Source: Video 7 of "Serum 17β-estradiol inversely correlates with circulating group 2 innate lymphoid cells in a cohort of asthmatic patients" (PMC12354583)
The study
The authors compare control (CTL) human neutrophil-like HL60 cells with plcg2 knockdown (plcg2kd) cells, following signalling, actin and migration responses to chemoattractants such as fMLP.

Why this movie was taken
To follow active Ras after fMLP is added. Cells express RBD-RFP (red), a biosensor for active Ras; where it gathers reports where Ras is active. The fMLP is mixed with the green dye Alexa 488, so green shows the stimulus arriving, not a cell protein. Top row CTL, bottom row plcg2kd. Columns appear to be red, green, transmitted light and merge. Ten frames, printed clocks 0 to 45 s (top in minutes, bottom in seconds). Stimulus given at the beginning. Printed bars read 10 µm (the legend says 5 µm). Dose uncertain: probably 0.1 nM by video order, but the legend's numbering is inconsistent and 10 nM is possible.

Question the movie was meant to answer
Does the distribution of the active Ras sensor change after fMLP, when and where, and do CTL and plcg2kd cells differ?

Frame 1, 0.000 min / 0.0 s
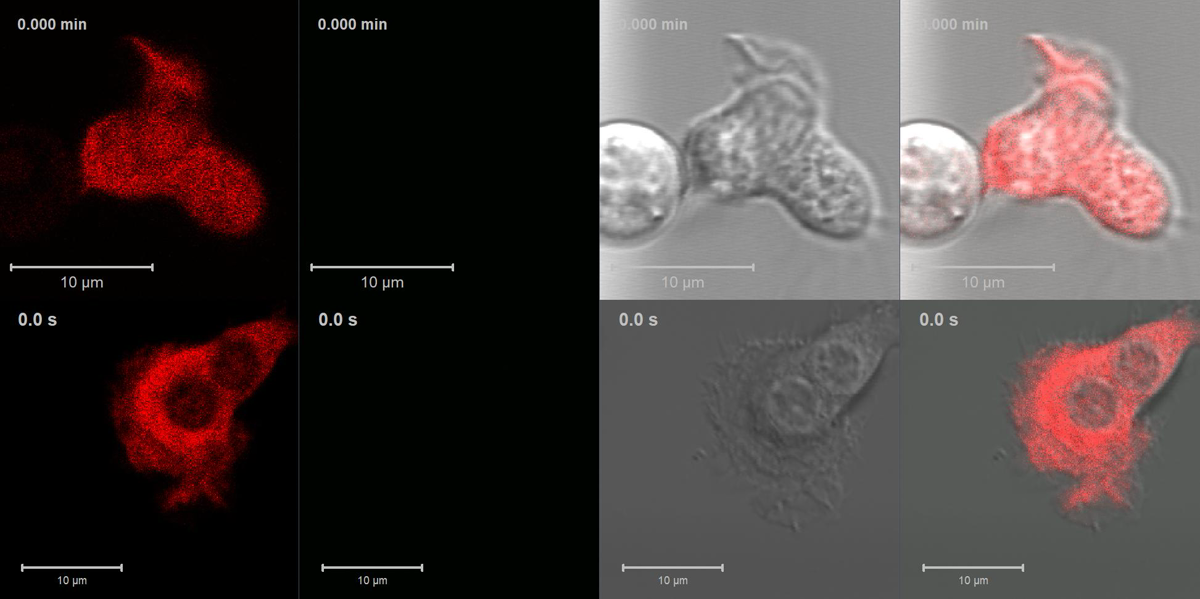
The control and plcg2 knockdown cells are still unstimulated, with most of their active-Ras sensor free in the cytoplasm. No Alexa 488 signal is present in either row, so fMLP has not yet reached them.

In neutrophils, fMLP binds a Gi-coupled receptor, and the freed Gβγ helps switch on Ras at the plasma membrane. Ras-GTP feeds PI3K and actin assembly, while RasGAPs shut it off. RBD-RFP binds Ras-GTP, so activation should draw it from cytosol to membrane. PLCγ2 produces DAG and calcium signals, which can influence both Ras activators and Ras inhibitors. Its loss could therefore weaken the response or prolong it, and the movie tests which.

The control cell or cells are elongated and lobed, with a pointed projection, so some polarity exists before stimulation. RBD-RFP fills them fairly evenly, with no clear continuous rim. The round neighbour carries almost none and can report little about Ras.

The knockdown cells are flat and spread, with fine spikes and a ragged lamella. The sensor is depleted from two round nuclei (probably two touching cells) and strongest around the larger one. That may largely reflect thicker cytoplasm there rather than local Ras activity. These differences in shape precede fMLP, so each row is best judged against its own baseline.

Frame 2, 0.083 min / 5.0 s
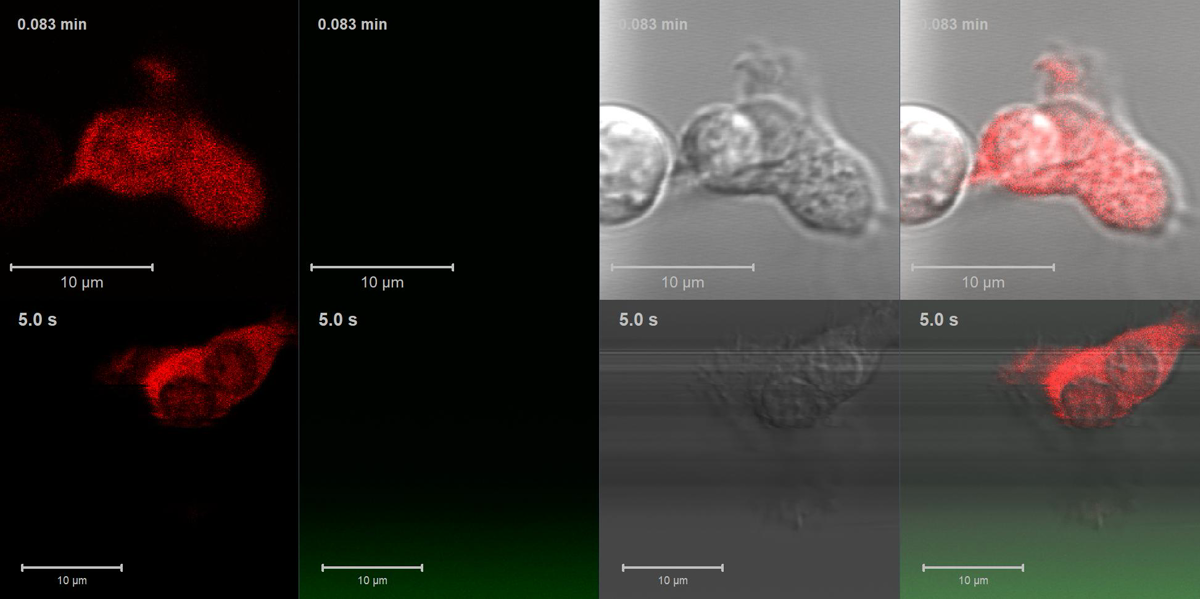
FMLP is just reaching the knockdown cells, but neither row yet recruits the active-Ras sensor to the membrane. Alexa 488 rises only toward the last-scanned edge of the knockdown field. Because the image is built line by line, this could be the stimulus arriving during the scan, so it cannot be read as a spatial gradient. None is detectable around the control cell.

The knockdown lamella loses its RBD-RFP signal while the cytoplasm beside the two nuclei stays bright. Ras shutting off is an unlikely cause: traces of the lamella's far edge persist in transmitted light, and the scan streaks suggest that adding fluid shifted focus above the thin, attached lamella. Retraction cannot be measured here.

The control cell's upper projection has lost its sharp tip and most of its sensor signal, and a fine process now extends toward the round neighbour. Ongoing protrusion and retraction probably contribute, along with a focus change. With no dye detected there, these changes cannot be credited to fMLP.

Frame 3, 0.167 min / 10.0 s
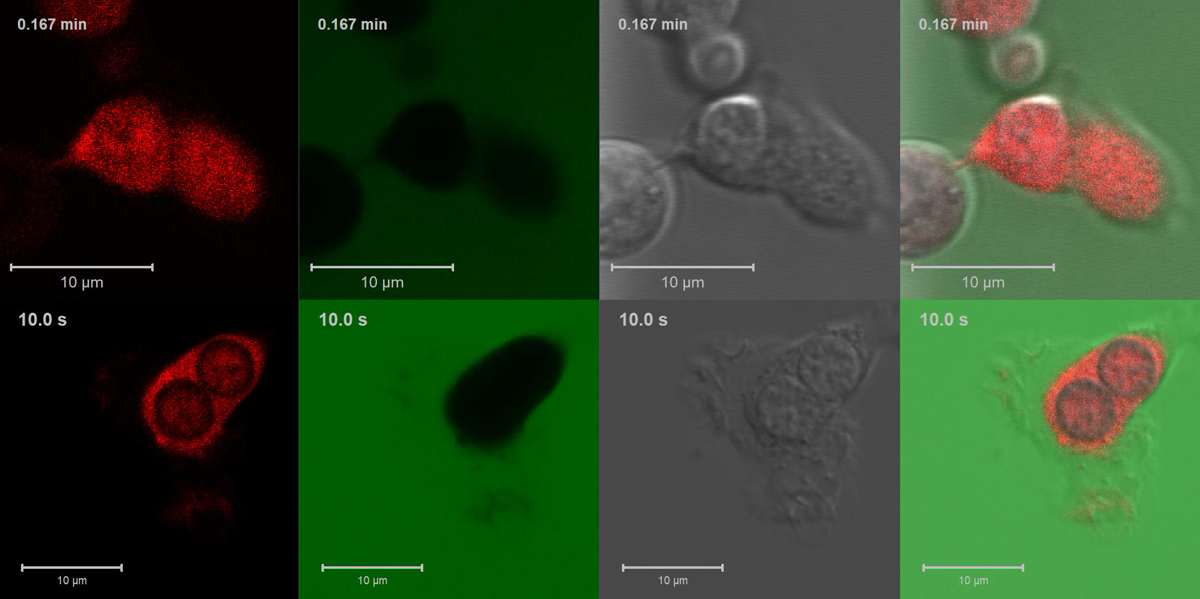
FMLP now bathes both rows, so receptors can signal, but neither cell clearly moves its active-Ras sensor to the membrane. Alexa 488 fills the medium and the cell bodies exclude it. Its different brightness in the two rows cannot be read as a difference in dose.

RBD-RFP still fills the control lobes diffusely. They now look separated by a cleft, with some dye between them, so they may be two touching cells or one constricted cell. The upper projection is gone from this section, and other cells have appeared above, probably through flow or a focus shift.

The knockdown cytoplasm forms a bright band around both nuclei. Because it spans the narrow space between nucleus and surface, it looks like confined cytosol rather than recruitment. One unbroken dye-free outline encloses both nuclei, so a single binucleate cell is now at least as likely as two. The lamella persists in transmitted light while dye covers most of it, supporting a section above it rather than Ras shutoff. Its faint sensor patches exclude some dye, so they are probably raised folds.

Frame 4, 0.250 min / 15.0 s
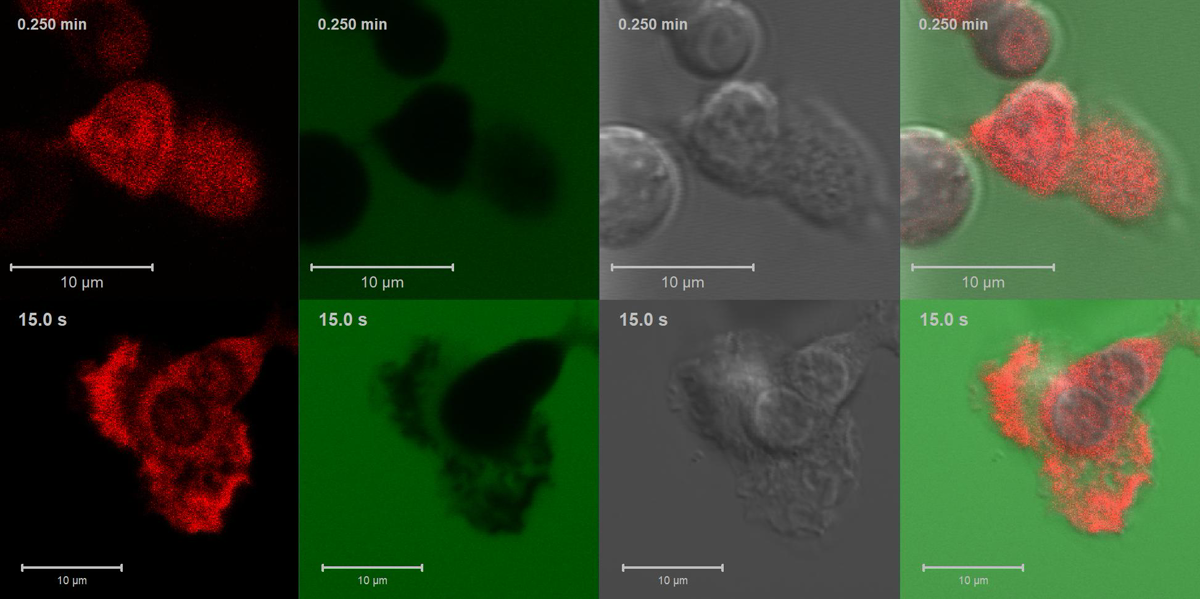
The knockdown cell now shows the first pattern consistent with Ras activation. RBD-RFP in the outer lamella rises from about 0.4 to about 1.5 times its level in the cytoplasm around the larger nucleus, reversing the baseline order, while the total sensor in section is close to that at 0 s. The lamella excludes dye again, so much of its sudden return is refocusing, which supports the earlier view that it was never lost. Refocusing alone does not easily explain a thin lamella outshining the thicker cell body, and the perinuclear band has dimmed. Probably fMLP receptors are driving Ras-GTP at the lamellar membrane and drawing sensor from the cytosol. Ruffles packing more membrane or cytoplasm into the section could also contribute, and growth of the lamella or the newly visible process beyond the smaller nucleus cannot be measured.

The control shows no comparable enrichment. Its pointed lobe has a thin edge only slightly brighter than the zone just inside it, and its centre is at least as bright as that edge, so this looks more like cytosol around a nucleus now in section than recruitment, although weak recruitment is not excluded. Its partner remains diffuse and blurred, so a difference between genotypes is only suggested.

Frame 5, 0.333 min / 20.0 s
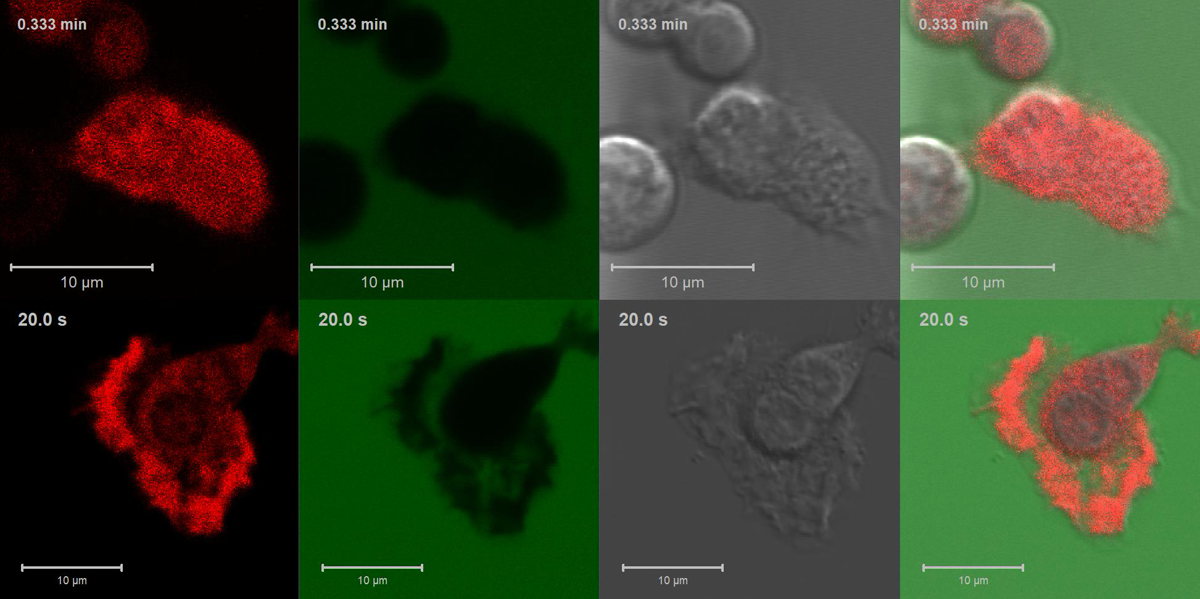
The knockdown cell is concentrating active Ras further into its leading margins. RBD-RFP forms a brighter, more continuous band along the lamella, now about twice the level around the larger nucleus, while the cytoplasm around both nuclei dims again, as expected if Ras-GTP is drawing sensor from a shared cytosolic pool. The cell body's dye-free outline barely changes, so refocusing explains this step less well than the last. The body also excludes dye more completely than the lamella yet carries less sensor, so cell volume alone cannot set the pattern. Folded membrane in ruffles could still add signal. Probably Ras activation is feeding PI3K and actin there: the margin between the upper arm and the lower tip moves outward by 1 to 2 µm, while the free end of the upper arm draws in, so the lamella is reshaping rather than advancing everywhere.

The control's sensor stays diffuse, and its pointed lobe still has no distinct bright periphery. Its partner brightens while excluding dye more fully, so more of it is probably in section. The upper projection seen before stimulation does not return with this refocusing, so the cell has probably withdrawn it. The cleft has closed, leaving one cell or two touching cells unresolved. A section near the attached membrane could hide recruitment.

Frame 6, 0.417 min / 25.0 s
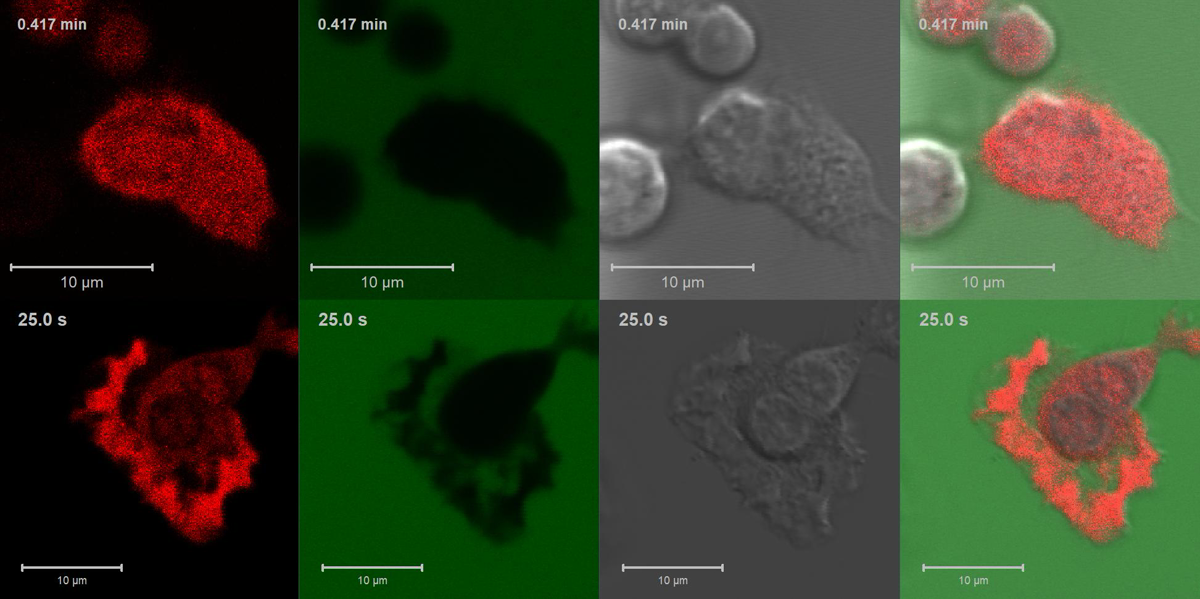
The knockdown cell keeps its active-Ras sensor concentrated at the lamella but breaks the smooth band into blunt lobes separated by notches. RBD-RFP and dye exclusion change shape together: some lobes reach slightly outward, while the band's upper arm narrows. This suggests the lamella is being remodelled into ruffles or small protrusions, probably by actin assembly downstream of Ras and PI3K, although actin is not labelled. The match with dye exclusion gives ruffle thickness a larger share of the pattern than I allowed. It still cannot explain why the fully dye-excluding cell body stays dimmer. That body barely dims further, so net sensor redistribution may be slowing.

The control cell still shows no convincing sustained rim. Its sensor and dye-free outline extend roughly a micrometre into the tapered end, where transmitted light already showed a ragged edge, so protrusion and a section change both remain possible. Its now smoother, continuous outline favours one cell, without proving it.

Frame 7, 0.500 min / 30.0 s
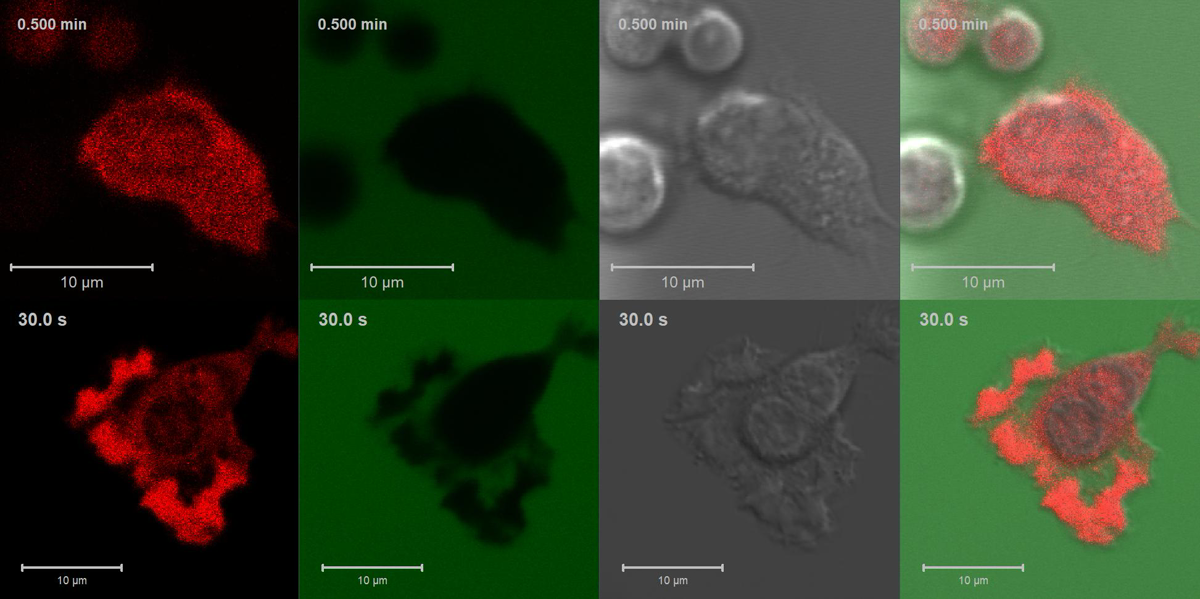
The knockdown cell now splits its active-Ras sensor into separate patches. The band parts at two main places along the lamella, leaving an upper arm, a side patch and a lower cluster. The upper arm thickens and one of its lobes reaches about a micrometre outward, while the margin beside the cell body dims. Dye enters the same gaps, yet transmitted light shows the lamella continuing across them. The patches are therefore probably raised ruffles, joined by lamella too thin or low to register in this section, so the gaps need not mean Ras has switched off. Since the body excludes dye fully but stays dimmer, local Ras activation remains likely. In other migrating cells, Ras and actin reinforce each other in such patches. With the body hardly dimming, sensor is probably being rearranged more than newly recruited.

The control cell deepens the indentation along one side and sprouts slight irregularities on the other, so it is changing shape, but its sensor remains diffuse around a faint nuclear outline, with no rim.

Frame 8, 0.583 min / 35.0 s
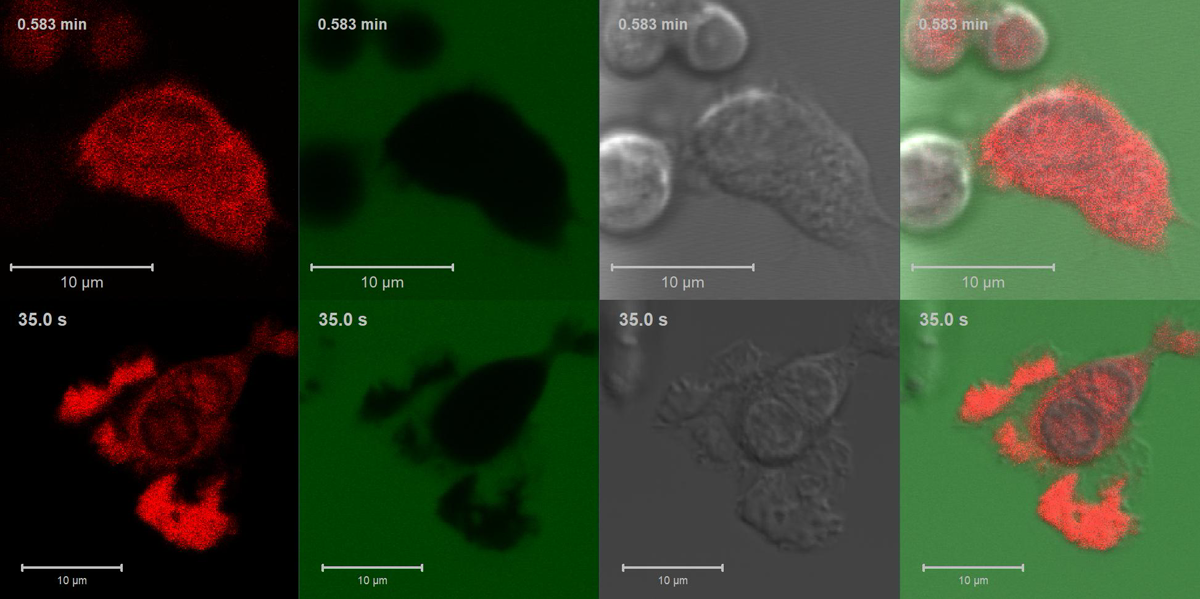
The knockdown cell is isolating its active-Ras sensor in separate raised fronts while the lamella between them thins and starts to withdraw. Between the lower cluster and the cell body, RBD-RFP falls away and dye enters, although transmitted light still shows thin lamella on the far side of that gap. The body's dye-free outline and the process beyond the smaller nucleus stay almost unchanged, so a large focus shift is unlikely. In the notch between the side patch and the lower cluster, sensor, dye and transmitted light agree that the cell edge has moved in by about 2 µm, so part of the separation is real. Loss of sensor over thin lamella still need not mean that Ras has switched off there.

The upper arm protrudes: its outer end moves 1 to 1.5 µm away from the cell body in sensor, dye exclusion and transmitted light, and the lower cluster's outer edge also advances, while the nuclei shift only about 0.3 µm. The lower cluster becomes more compact and the side patch shrinks, so the patches change independently. Local Ras-actin feedback could do this, as in Dictyostelium, where Ras-GTP and branched actin form one excitable system [PMC13012077], but actin is unlabelled. Perinuclear cytoplasm no longer dims, giving no evidence of further sensor depletion.

The control cell curves slightly more around its indentation and begins to push small lobes toward its round neighbour, but its sensor stays diffuse, with no sustained rim.

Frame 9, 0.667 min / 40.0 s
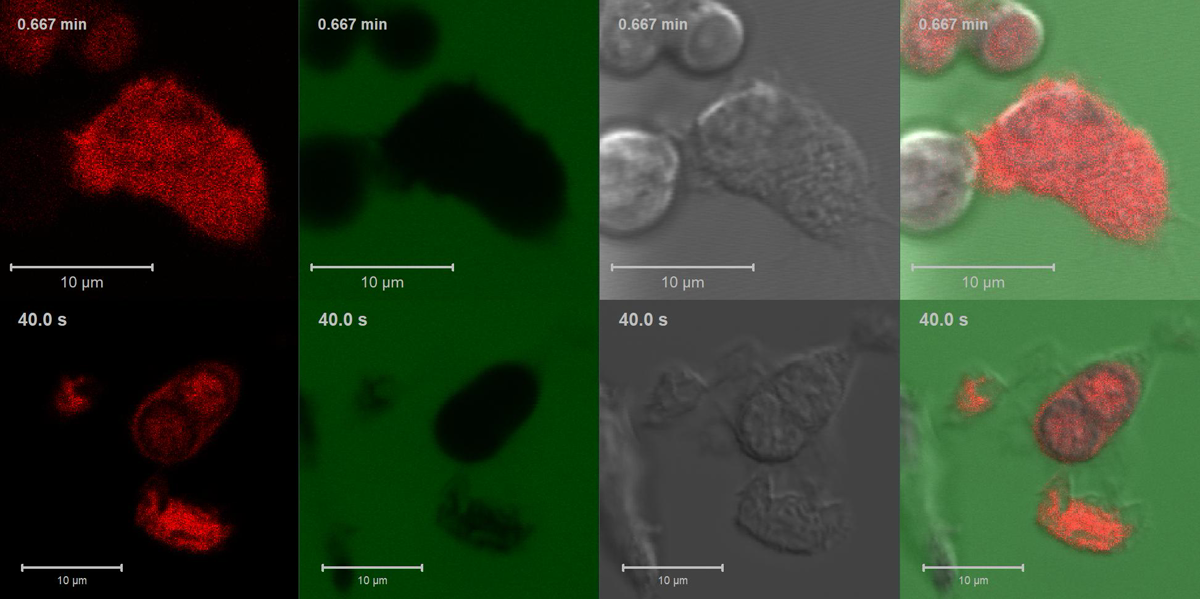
The knockdown cell has probably not lost its protrusions. The section now lies above most of them: the body's dye-free outline shrinks by about a quarter and the process beyond the smaller nucleus drops out of it. The upper arm shrinks to a remnant of its outer end and the side patch loses its sensor, yet transmitted light still traces faint edges of the arm's inner part and of that process. The outer end of the arm lies about a further micrometre from the body in transmitted light, so it probably went on extending while most of it was out of section. This is not evidence of rapid collapse or Ras shutoff, although some retraction could be hidden.

The lower cluster stands tall enough to remain in section, becoming narrower and crumpled like a folded ruffle. Dye now partly enters it, yet its RBD-RFP still exceeds that of the fully dye-excluding cell body. Thickness alone therefore explains it poorly, and persistent local Ras activity remains likely. The body's thin outer rim is no brighter than its nuclear regions, so it is probably confined cytosol.

The control cell blunts its tapered end and enlarges the small irregular lobes facing its round neighbour, with some section change possible. Its sensor stays diffuse, showing shape change without visible Ras polarization.

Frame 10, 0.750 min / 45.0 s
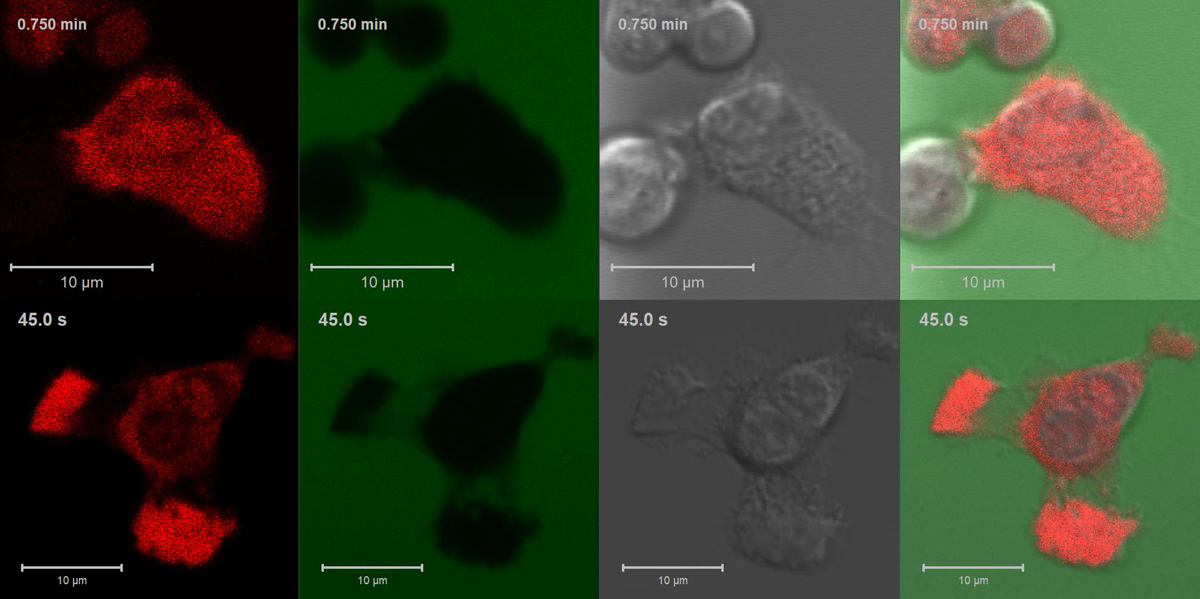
The knockdown cell has drawn its broad lamella into two advancing fronts, and active Ras remains concentrated in both. The upper arm and lower cluster return as broad, sensor-rich sheets within 5 s, which is partly refocusing toward the attached side. Real growth is also present: the arm's outer end now reaches about 2.5 µm beyond its 35 s position, over ground where transmitted light showed no cell at 30 s, and the lower front reaches 1 to 2 µm further. Lamella has meanwhile withdrawn from the side between the fronts and from the margin beside the body, because dye fills those places and their transmitted-light texture has largely gone although thin strands and sheets elsewhere are in section. Only faint, sensor-poor lamella and fine strands join the fronts to the body.

The process beyond the smaller nucleus is a useful internal comparison: it excludes dye partly but carries far less RBD-RFP than the arm. Protrusion alone therefore does not concentrate the sensor, supporting selective Ras activation in the two fronts. The nuclei have moved about 1 µm since 35 s, and about 2 µm since 20 s, away from this process and toward the space between the fronts, so it is probably a trailing end.

The control cell keeps its lobe beside the round neighbour with a smoother outline, flattens its indentation and draws its tapered end in slightly, but its sensor stays diffuse. Losing PLCγ2 may weaken calcium-dependent RasGAPs such as CAPRI, which needs its calcium-binding domain to reach the membrane [PMC9630474], and so sustain Ras, but one main cell per genotype, different starting shapes and shifting focus leave that unproven.

